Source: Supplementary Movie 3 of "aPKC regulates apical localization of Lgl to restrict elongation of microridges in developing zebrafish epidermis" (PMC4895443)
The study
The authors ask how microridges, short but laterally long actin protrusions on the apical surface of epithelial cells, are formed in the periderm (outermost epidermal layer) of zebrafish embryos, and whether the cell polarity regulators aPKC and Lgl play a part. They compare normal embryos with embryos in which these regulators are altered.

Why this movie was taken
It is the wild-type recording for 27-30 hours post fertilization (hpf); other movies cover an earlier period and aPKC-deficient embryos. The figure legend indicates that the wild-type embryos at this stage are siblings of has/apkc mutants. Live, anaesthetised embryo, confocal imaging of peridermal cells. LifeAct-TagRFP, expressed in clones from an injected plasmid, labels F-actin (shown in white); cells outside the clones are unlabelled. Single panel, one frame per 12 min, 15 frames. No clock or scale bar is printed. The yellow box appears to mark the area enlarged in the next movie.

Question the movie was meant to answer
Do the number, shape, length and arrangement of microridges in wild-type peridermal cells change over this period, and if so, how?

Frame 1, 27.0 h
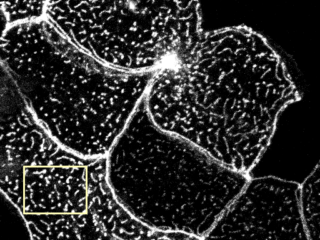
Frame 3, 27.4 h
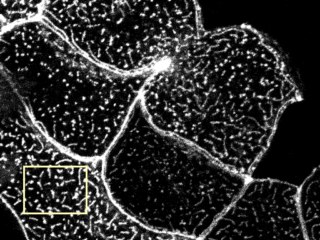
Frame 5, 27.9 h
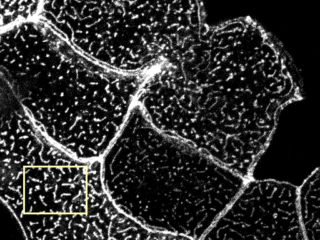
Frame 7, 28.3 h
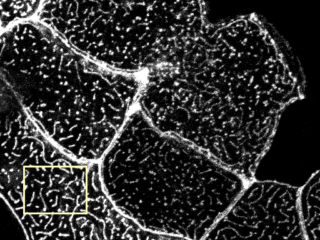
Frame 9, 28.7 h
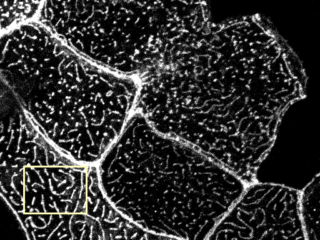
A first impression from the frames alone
Ridge growth may follow each cell's own apical area change, with neighbours moving in opposite directions. Seen: the cell left of centre loses its drawn-out corner and gains longer ridges. The wrapped cell gains room at the waist and outer border, and its early curved ridges do not lengthen overall. The dim central cell appears to widen as its border with the boxed cell shifts outward, and it advances only from pegs to short rods. Known: in other zebrafish periderm work, myosin-driven apical constriction promotes joining of pegs into ridges. Inference: exchange of apical area between neighbours could explain why cells of the same age in one clone are out of step. The boxed cell is cut by the frame, so its area cannot be measured, and four cells give only a correlation.

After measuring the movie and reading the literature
Whether skin ridges follow cell area stays unsettled
Neighbouring zebrafish skin cells lengthen their surface ridges at different rates, but this movie cannot show that cell area is the cause: only two of five cells have a trustworthy area change, and one fits the idea while the other widens and still grows longer ridges.

The decisive tests are missing. The field cuts every cell at some time, nuclei and membrane are unlabelled, and nothing perturbs cell area, so this movie cannot show what sets ridge growth.

What is seen is that neighbouring skin cells are out of step. Ridges lengthen in 4 of 5 measured cells (1.5- to 2.6-fold) and not in the wrapped cell (x0.86-1.05). The left cell's corner retracts, the wrapped cell's waist opens to 104 pixels, and a bright actin node at that corner fades.

The first reader suggested that ridge growth follows area. Taken raw, 4 of 5 cells fit, and the five rank in the predicted direction (rho about -0.7, n = 5). But the area sign can be accepted in only 2 of 5. The left and boxed cells shrink or grow depending on the window, whose anchors were themselves poor, and the lower-right cell is cut by the frame. Of the two accepted, the wrapped cell fits and the central cell opposes, widening by 4-5% as its ridges lengthen by half. Within cells, simultaneous frame-to-frame changes show no consistent negative relation; some negative detrended and lagged values favour the idea but change with threshold. The opening waist has ridges no shorter than elsewhere in that cell. The link is unsettled.

A second reading concerns one cell. The wrapped cell has two lobes, a saturated node and a facing notch, resembling the one real cleavage furrow filmed, in Movie 13. Its waist opens, so a late furrow may be regressing. Against this, no furrow was seen, the gap is already about 46-60 pixels wide at the start, the node lies to one side, no continuous actin band crosses the waist, some area gain is at the outer border, and the Movie 13 furrow did not reopen. Extrusion or ordinary junction remodelling remain possible. I give regression 40%. In that single division, ridges lengthened in one daughter and not the other, so division state does not explain ridge length cleanly either.

The source figures that show these time-lapses (Figs 1 and 4) contain only small crops; the paper reports lengthening from 27 hpf and compares area only at 48 hpf. Furrow regression in the zebrafish surface layer is known in Rab25 mutants, ridge loss and return around division is known, and contraction-aided peg joining is cited in later papers. Filming membrane and nuclei in a wider field from 24 hpf would test both ideas.

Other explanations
(a) Area change drives ridge growth (first reader), about 25%. For: with raw in-frame areas 4 of 5 cells fit (L, B and R smaller and longer-ridged; W larger, not lengthening), and ranking the five cells by area change against ridge gain gives rho about -0.7 (computed by hand; n = 5, not significant). C, although it lengthens, gains less than L, B and R. W has detrended r -0.54 (p 0.04) at one threshold; lagged values are B -0.54 (p 0.06) and L -0.70 (p 0.01) at one threshold each. Myosin contraction is reported to aid peg joining. Against: three of the four fitting signs depend on the window; C widens as its ridges lengthen (level r +0.77 to +0.83); L's lagged value is -0.07 at the other threshold and W's detrended value -0.37 (p 0.18); simultaneous frame-to-frame r spans -0.27 to +0.54; many tests, no correction; W's opening waist has no shorter ridges than its other lobes.
(b) Extrusion or a closing rosette left the node: explains fading, not the facing notch. About 20%, against 40% for furrow regression.
(c) Ordinary junction remodelling: explains retraction and outer-border movement, less well the bright node. About 25%; other causes 15%.
(d) Brightness or focus: thresholds were scaled per cell, and dim R lengthens strongly, so brightness alone is unlikely.
(e) Cell-cycle stage: 1 division in Movie 13. Upper lobe 5.7 to 4.5 px before division and 7.9 after; at the lower threshold 8.2, 6.3 and 10.2 with overlapping spread. Lower daughter 7.2 to 6.5; neighbour 5.1 to 5.2. Untested for the cells here.

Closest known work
All opened at passages, not in full.
PMC8034978, nearest to the furrow reading: bridge regression or furrow snap-back gives large binucleate cells in the zebrafish surface layer of Rab25 mutants during epiboly. Differs: mutant, earlier stage, no ridges. Left as new: only a possible instance in 1 sibling wild-type cell at 27-30 hpf, with ridges that stay short.
PMC4309568: at 30 hpf ridges shorten and vanish before cleavage and return during it; neighbours change shape without losing ridges. Movie 13 agrees in part. Differs: no failed division, no area-ridge measurement in the passages read.
PMC7535935 and PMC10238495, nearest to the area reading: both cite van Loon 2020 for contraction or apical constriction promoting peg joining. Left as new: only the untested idea of exchange between neighbours. van Loon 2020 could not be opened (id from memory).
PMC4895443: source paper.

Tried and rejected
Watershed areas: sign accepted for W and C, not for L, B or R. Anchored windows: anchors moved unreliably, so they show that signs depend on the window and do not settle them. Correlations at level, detrended, differenced and lagged: levels are trend-driven, the rest unstable across thresholds. Movie 7 mutants: the yellow box was not removed and cell 2 leaked (discarded); for cells 1, 3 and 4 area-length r was -0.64, -0.01 and -0.36, but their areas varied only a few per cent, so this neither supports nor refutes. First Movie 13 measure was spoiled by the box and redone. The measure does detect the visible lengthening in L, B and R, so W's flat result counts.

